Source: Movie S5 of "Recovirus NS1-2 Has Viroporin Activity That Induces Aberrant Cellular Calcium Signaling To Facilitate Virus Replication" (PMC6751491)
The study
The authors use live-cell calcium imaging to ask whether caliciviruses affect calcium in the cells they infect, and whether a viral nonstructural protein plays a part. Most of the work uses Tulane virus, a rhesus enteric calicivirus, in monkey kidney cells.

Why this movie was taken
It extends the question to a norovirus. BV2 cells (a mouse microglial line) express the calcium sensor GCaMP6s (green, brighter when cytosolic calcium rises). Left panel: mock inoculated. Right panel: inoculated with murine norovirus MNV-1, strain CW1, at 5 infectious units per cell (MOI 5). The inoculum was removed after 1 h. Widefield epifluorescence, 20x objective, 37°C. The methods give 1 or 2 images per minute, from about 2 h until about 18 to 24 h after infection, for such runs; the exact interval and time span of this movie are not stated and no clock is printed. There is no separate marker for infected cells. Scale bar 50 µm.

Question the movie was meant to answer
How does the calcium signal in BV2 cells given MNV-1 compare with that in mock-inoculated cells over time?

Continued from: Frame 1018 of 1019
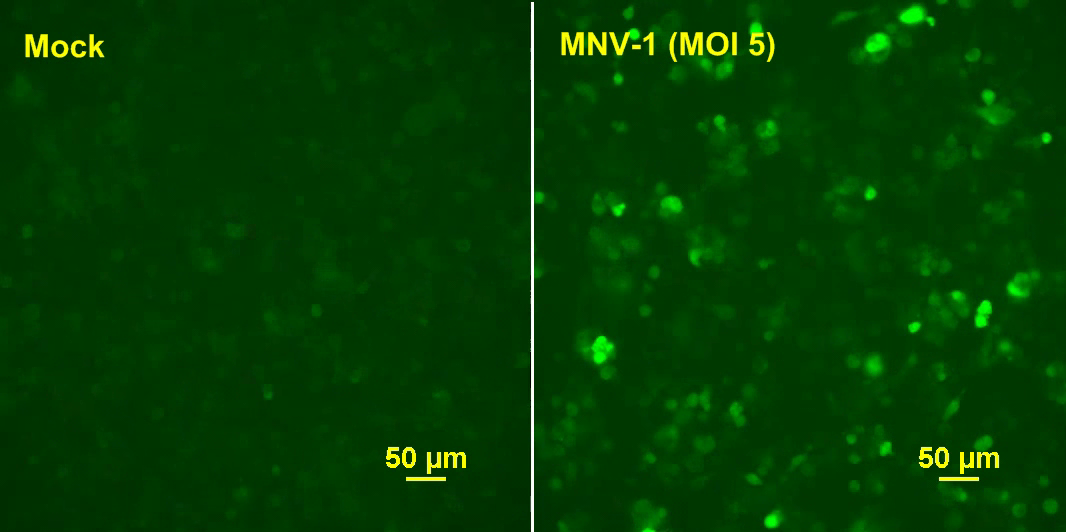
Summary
BV2 cells keep cytosolic calcium low by pumping it out of the cell and into the endoplasmic reticulum; release or entry raises it briefly, and GCaMP6s brightens. From frame 1 the MNV-1 culture holds many brighter cells and the mock culture sits near background, a gap that probably reflects unequal sensor content at least in part. Throughout, single cells in both cultures fire and recover at different times. The round inoculated cell near the right edge fires strongly around frames 90, 297, 345, 430, 633, 817 and 975; one small round mock cell spikes more than 40 times from frame 13 to the end, usually for only 2 to 6 frames. Neither culture rises collectively or fires faster with time. The inoculated culture dims: about a third of its early bright cells (27 of 75) lose over half their signal for good, against 2 of 79 faint mock ones. At the stated rate the run covers about 8.5–17 h; both panels repeat one image from about frame 23 to 47.

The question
MNV-1-inoculated cells give far brighter signals than mock cells, and more that last tens of frames. They do not signal more often: scaled to each cell's baseline, doubling rises are at least as common in mock (about 970 against 530, or 390 against 300 with a lower background estimate). The apparent quiet of mock comes largely from its dimness. The movie therefore answers the question only partly. The cultures differ at frame 1 and no onset or increase follows, whereas in the companion Tulane virus movie mock and infected monkey cells start alike and only infected cells brighten, by about 13 h. Without an infection marker or matched sensor levels, this movie cannot show that virus causes the signals.

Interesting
First, steady bright inoculated cells fade smoothly, typically over about 75 frames, often without spikes and at scattered times, such as the brightest cell of the lower cluster after frame 700. Leaking sensor in dying cells would fit, since infected macrophages lose viability from about 9 h at this dose [PMC11398682]; detachment or clearance by neighbours is possible. Confidence is high for loss, moderate for death. A death dye and viral-protein staining would test it.

Second, a few inoculated cells stay raised instead of recovering. Of two touching cells beside the right-hand cluster, one climbs from about frame 300 and stays high; the other recovers from many bursts, then stays high almost continuously from about frame 941. Failing clearance, store leak or rounding could explain this. Confidence in the cause is low; a ratiometric sensor and store-operated entry blockers would help.

Third, inoculated signals last longer: among doubling rises the longest tenth exceed about 20 frames, against about 8 in mock. Viral store leak is one explanation, selection of a different cell state another. Repeating this with matched sensor brightness and inactivated virus would separate them.

